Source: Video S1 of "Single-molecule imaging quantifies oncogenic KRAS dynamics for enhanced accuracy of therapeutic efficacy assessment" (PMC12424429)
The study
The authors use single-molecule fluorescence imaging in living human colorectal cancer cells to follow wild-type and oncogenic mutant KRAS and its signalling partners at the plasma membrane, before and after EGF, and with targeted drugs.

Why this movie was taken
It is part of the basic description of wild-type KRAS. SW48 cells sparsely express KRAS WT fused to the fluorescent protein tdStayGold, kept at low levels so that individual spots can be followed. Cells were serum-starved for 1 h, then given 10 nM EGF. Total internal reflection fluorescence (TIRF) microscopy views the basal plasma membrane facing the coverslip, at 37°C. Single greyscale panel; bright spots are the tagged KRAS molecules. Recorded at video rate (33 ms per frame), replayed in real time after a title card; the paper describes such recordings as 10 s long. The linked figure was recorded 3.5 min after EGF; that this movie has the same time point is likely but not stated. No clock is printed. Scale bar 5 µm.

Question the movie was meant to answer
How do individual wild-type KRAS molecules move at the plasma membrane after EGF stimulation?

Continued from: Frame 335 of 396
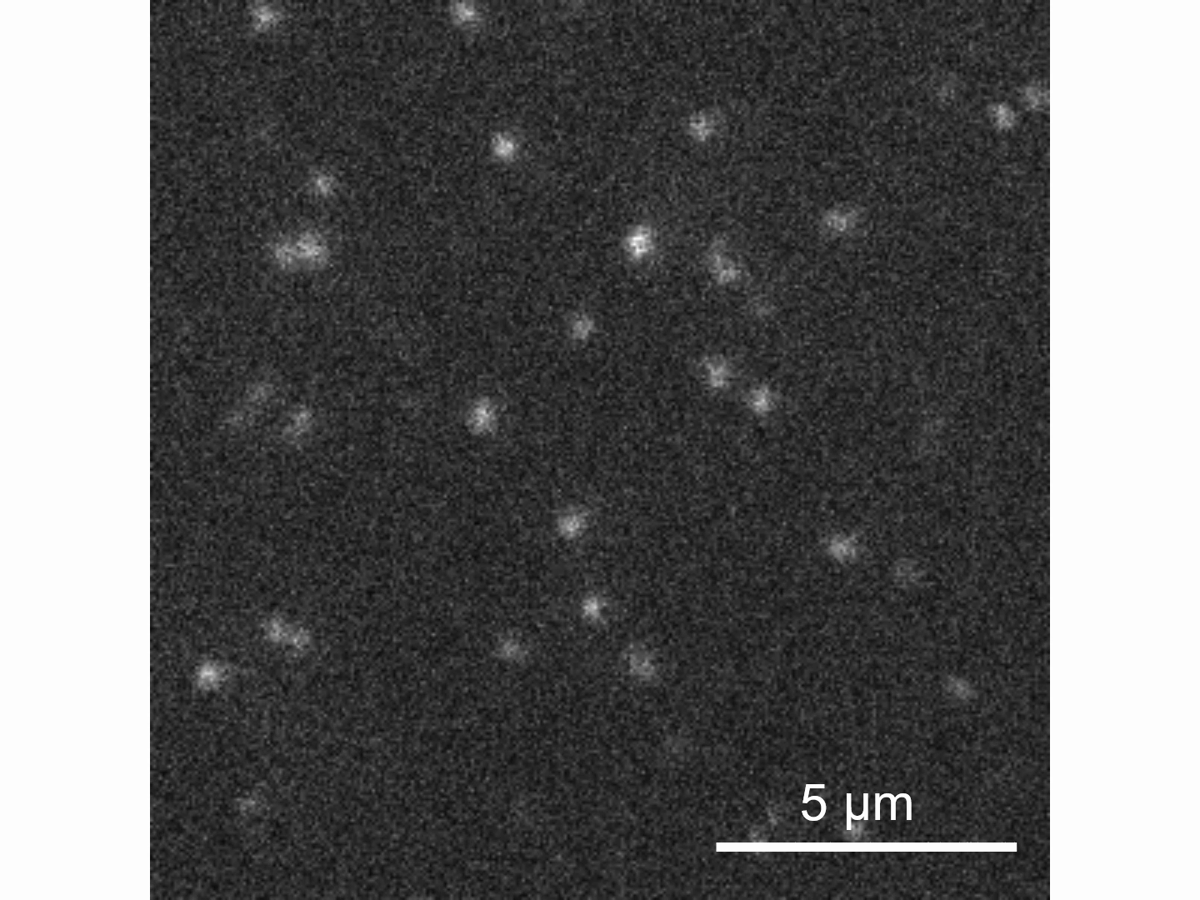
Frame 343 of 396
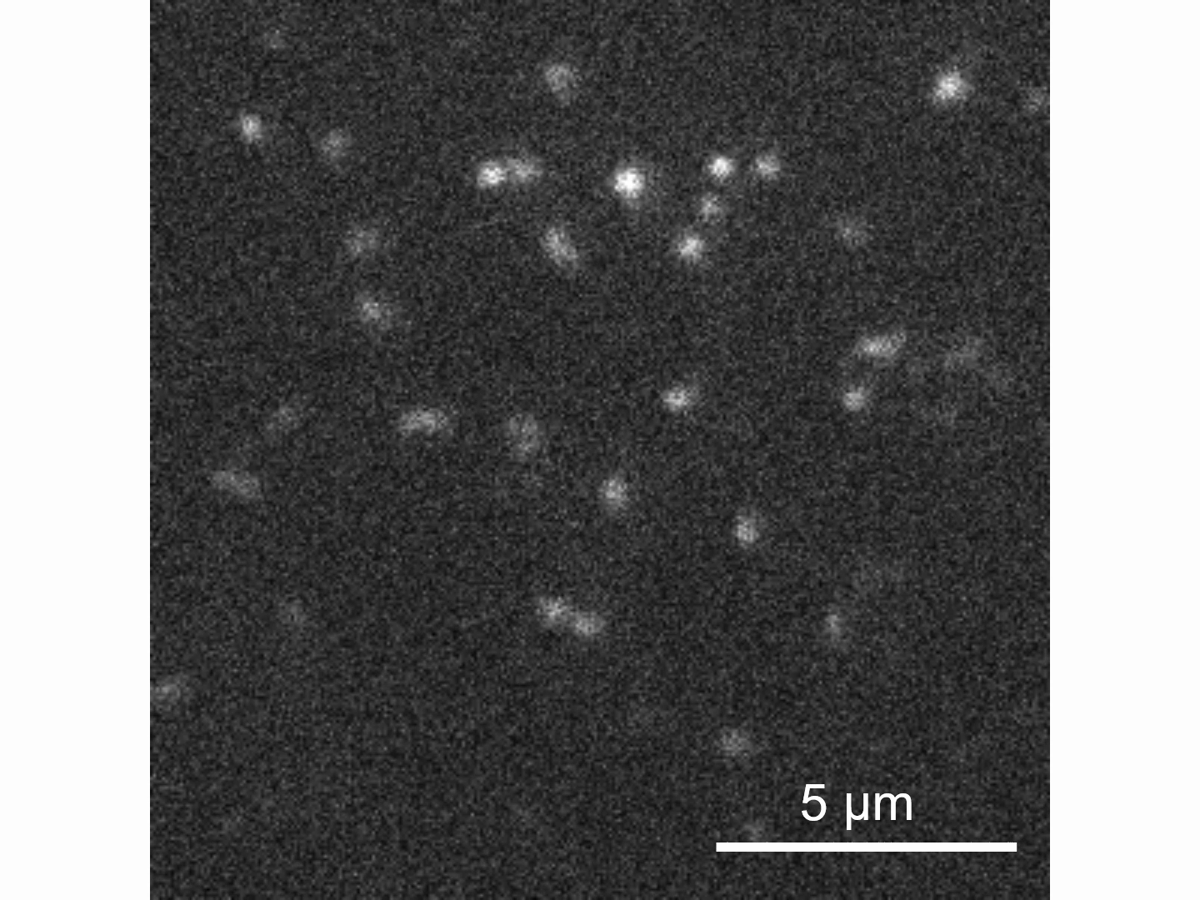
Wild-type KRAS gains an unusually bright arrival during this 0.27 s. On the right, a compact spot appears within 0.07 s where nothing was visible within about 1.7 µm, probably landing from the cytosol, though a fluorophore turning on is possible. It stays within about 0.4 µm for 0.07 s, then wanders up to 0.6 µm while dimming and stretching. By then faint signals lie 1-1.6 µm beyond it. Several molecules arriving together and dispersing could explain this, but so could one slowly moving tag losing a fluorophore beside unrelated neighbours.

Holding and release continue: a dim molecule left of centre stays within about 0.15 µm for 0.17 s, then is absent from its site. A brighter molecule 1.1 µm away 0.07 s later may be the same one, though that would be a long step for 1 µm²/s.

The upper-centre object dims as it moves about 1 µm, then slows, spreads and condenses into a bright spot. That favours renewed encounter over one enduring assembly.

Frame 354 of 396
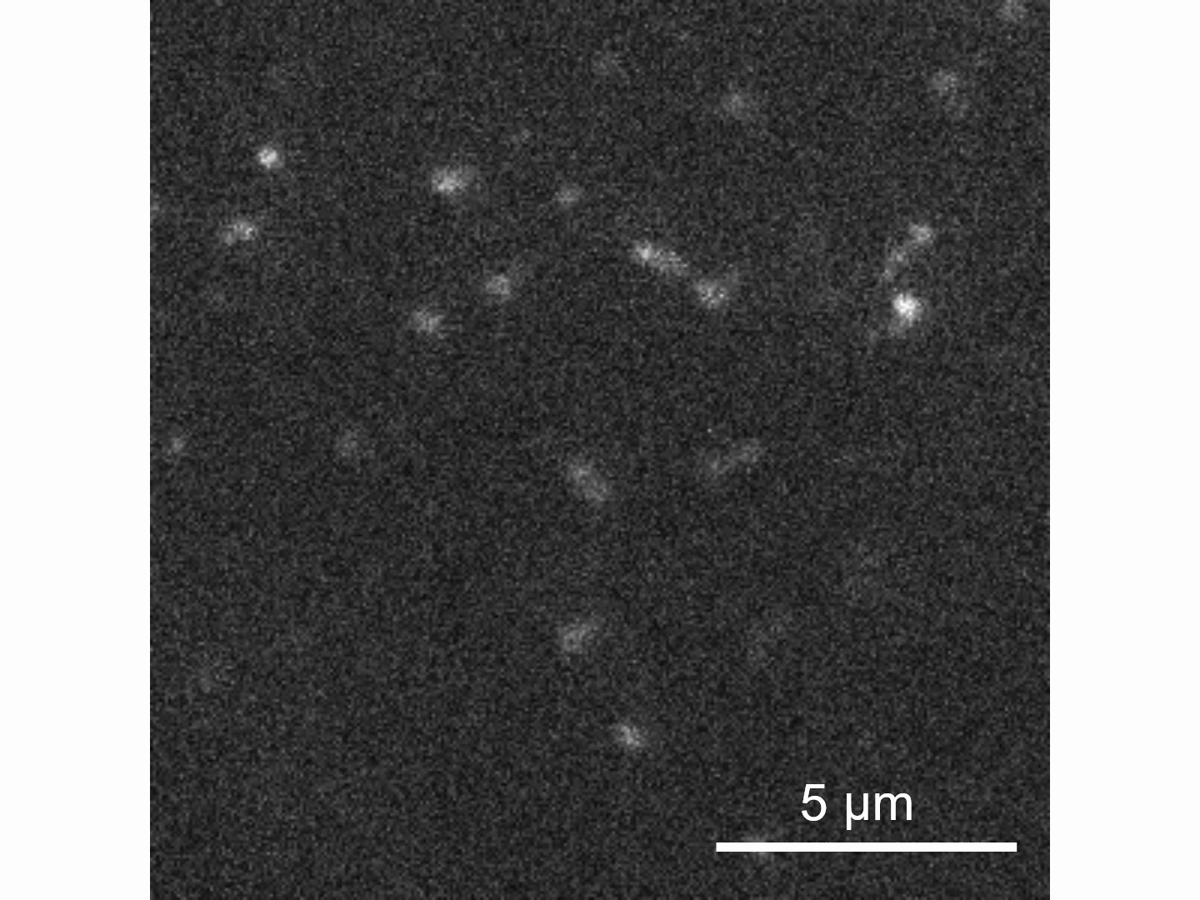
Wild-type KRAS is visibly turning over on the inner leaflet during this 0.37 s. A central molecule roams, then vanishes within 0.07 s with no new signal nearby to account for it, so it unbound or bleached. Later another appears left of that area, with nothing clear within about 1.5 µm, so it probably landed from the cytosol, and smears within 0.07 s as though diffusing straight away. Visible molecules fall from about 35 to 24 by the end, but overlap and blur may exaggerate this loss.

Slowing comes partway along one path: a molecule in the lower centre takes two steps of about 0.5 µm, then keeps within about 0.4 µm for 0.23 s, when free diffusion at 1 µm²/s would carry it about 1 µm. It becomes drawn out at the end, perhaps leaving a small domain or partner, though a stretch this loose also occurs by chance.

The bright upper-centre object disperses within 0.07 s, further evidence for brief overlap. On the right, molecules strung over about 3 µm gather within roughly 1 µm, ending with a very bright spot, but convergence alone does not show binding.

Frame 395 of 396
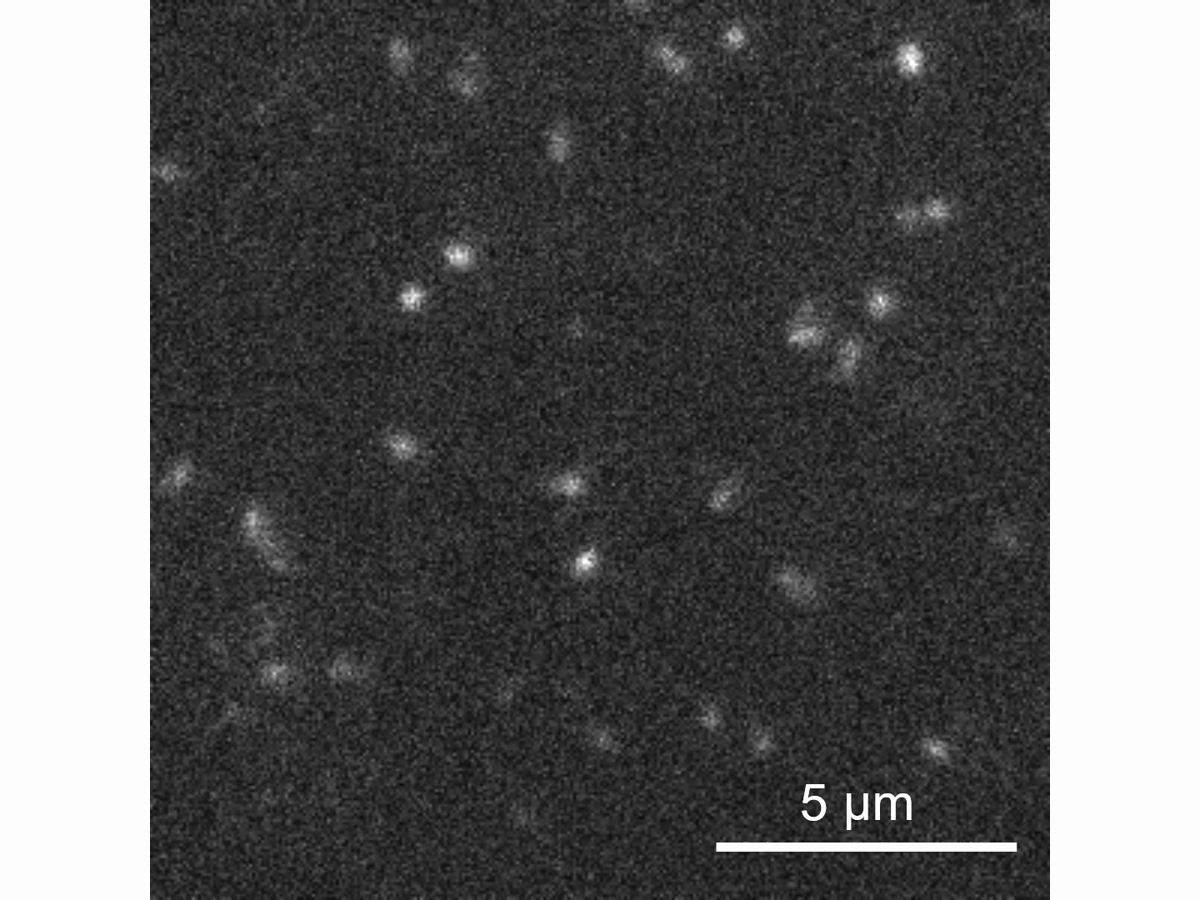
Wild-type KRAS keeps visiting one membrane region at the right margin while it exchanges elsewhere. Signals recur there through the whole 1.4 s, as one, two or three molecules, whereas free diffusion at 1 µm²/s would carry a molecule about 2.3 µm. Within it, one site about 0.2 µm across is occupied early, for about 0.4 s, and again by another molecule near the end. Successive visitors to a partner-rich patch, a lipid domain or the base of a thin process fit better than one fixed cluster.

The cell's margin also channels KRAS. At the lower right, a molecule moves about 2 µm outward and keeps to one straight line for the last 0.7 s, with sideways scatter of only about 0.02 µm. At the lower left a bright molecule runs outward about 1.3 µm, lingers within about 0.3 µm for 0.3 s at the far end, then returns most of the way before it is lost. Both are probably inside thin processes.

More molecules are visible at the end than at the start, so the last dip was no lasting loss: arrivals still offset departures. Across the movie, stimulated wild-type KRAS mostly diffuses, with temporary trapping and brief encounters. Without GTP or effector readouts, these holds cannot be assigned to signalling.

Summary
KRAS is a lipid-anchored GTPase that diffuses along the inner plasma membrane and exchanges with the cytosol. From other work, EGF receptors load it with GTP through GRB2 and SOS, and active KRAS recruits RAF.

In this SW48 cell, about 10 s of recording follow the title card; times below count from the first cell frames (about frame 92). Taken together, the KRAS positions outline the cell's base: a broad body about 12 µm wide with about a dozen thin straight processes, probably filopodia or retraction fibres. On the body KRAS mixes as expected for diffusion at about 0.8 µm²/s. In the processes it shuttles along one line, as at the upper right over the first 2.5 s. Some molecules stop: a dim central one stays within about 0.1 µm for 0.95 s (5.6-6.5 s), one above the scale bar for 1 s (5.8-6.8 s), and a site left of centre is occupied for about 1.4 s from 0.3 s. Bright signals repeatedly form and split, as at 5.8-5.9 s. Visible molecules fluctuate, about 35 at the start, 27 around 4-5 s and 35 in the last second, so arrivals roughly replace unbinding and bleaching.

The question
The movie answers partly. Individual wild-type KRAS molecules mostly diffuse sideways and are interrupted by temporary trapping, from a few tenths of a second to about 1 s. Linking spots frame by frame gives about 0.8 µm²/s, probably somewhat low because the longest jumps cannot be linked. That resembles the fast state of KRAS4B in HeLa cells, 0.95 µm²/s beside slower states of 0.24 and 0.06 (PMC7060043). Stays within 0.2 µm lasting about 0.25 s or more occur 82 times, against five or fewer expected from simple diffusion, so trapping is real. Pauses of about 0.1 s of that size are no commoner than chance, so single brief holds should not be over-read.

It does not give state fractions or binding times, since most paths last under 0.3 s before crossing, loss or bleaching. A few very dim fixed spots may not be KRAS. Without a pre-EGF recording or GTP readout, the movie cannot show that EGF caused any of this motion. The paper's KRAS G13D movie, linked the same way, gives about 0.7 µm²/s and also contains long holds.

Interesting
1. KRAS enters thin processes and moves there in one dimension, with sideways scatter of about 0.02 µm (frames 92-167 at the upper right, 364-395 at the lower right). Confidence is high for the linear motion, moderate for what the processes are. Some apparent confinement and recurring sites near the edge, such as the right-hand region at 8.7-10.1 s, may reflect this geometry. A membrane or actin marker would separate geometry from trapping.

2. The brightest signals usually split within about 0.1 s (frames 265-270), though one in the upper centre stayed bright for several tenths of a second. Most look like brief overlap rather than stable dimers, with moderate confidence. Two-colour KRAS and co-diffusion analysis, compared with a lipid anchor alone, would separate the two.

3. Long holds can end in a sudden move (frames 259-288) or in loss on the spot (267-296). KRAS probably switches between bound and free states; confidence is high for trapping, low for its cause. In U2OS cells KRAS G12D is immobilised in domains of about 70 nm (PMC7060040). Simultaneous imaging of SOS1, RAF or a RAS-binding domain, and effector-binding mutants, would show whether the holds require partners.

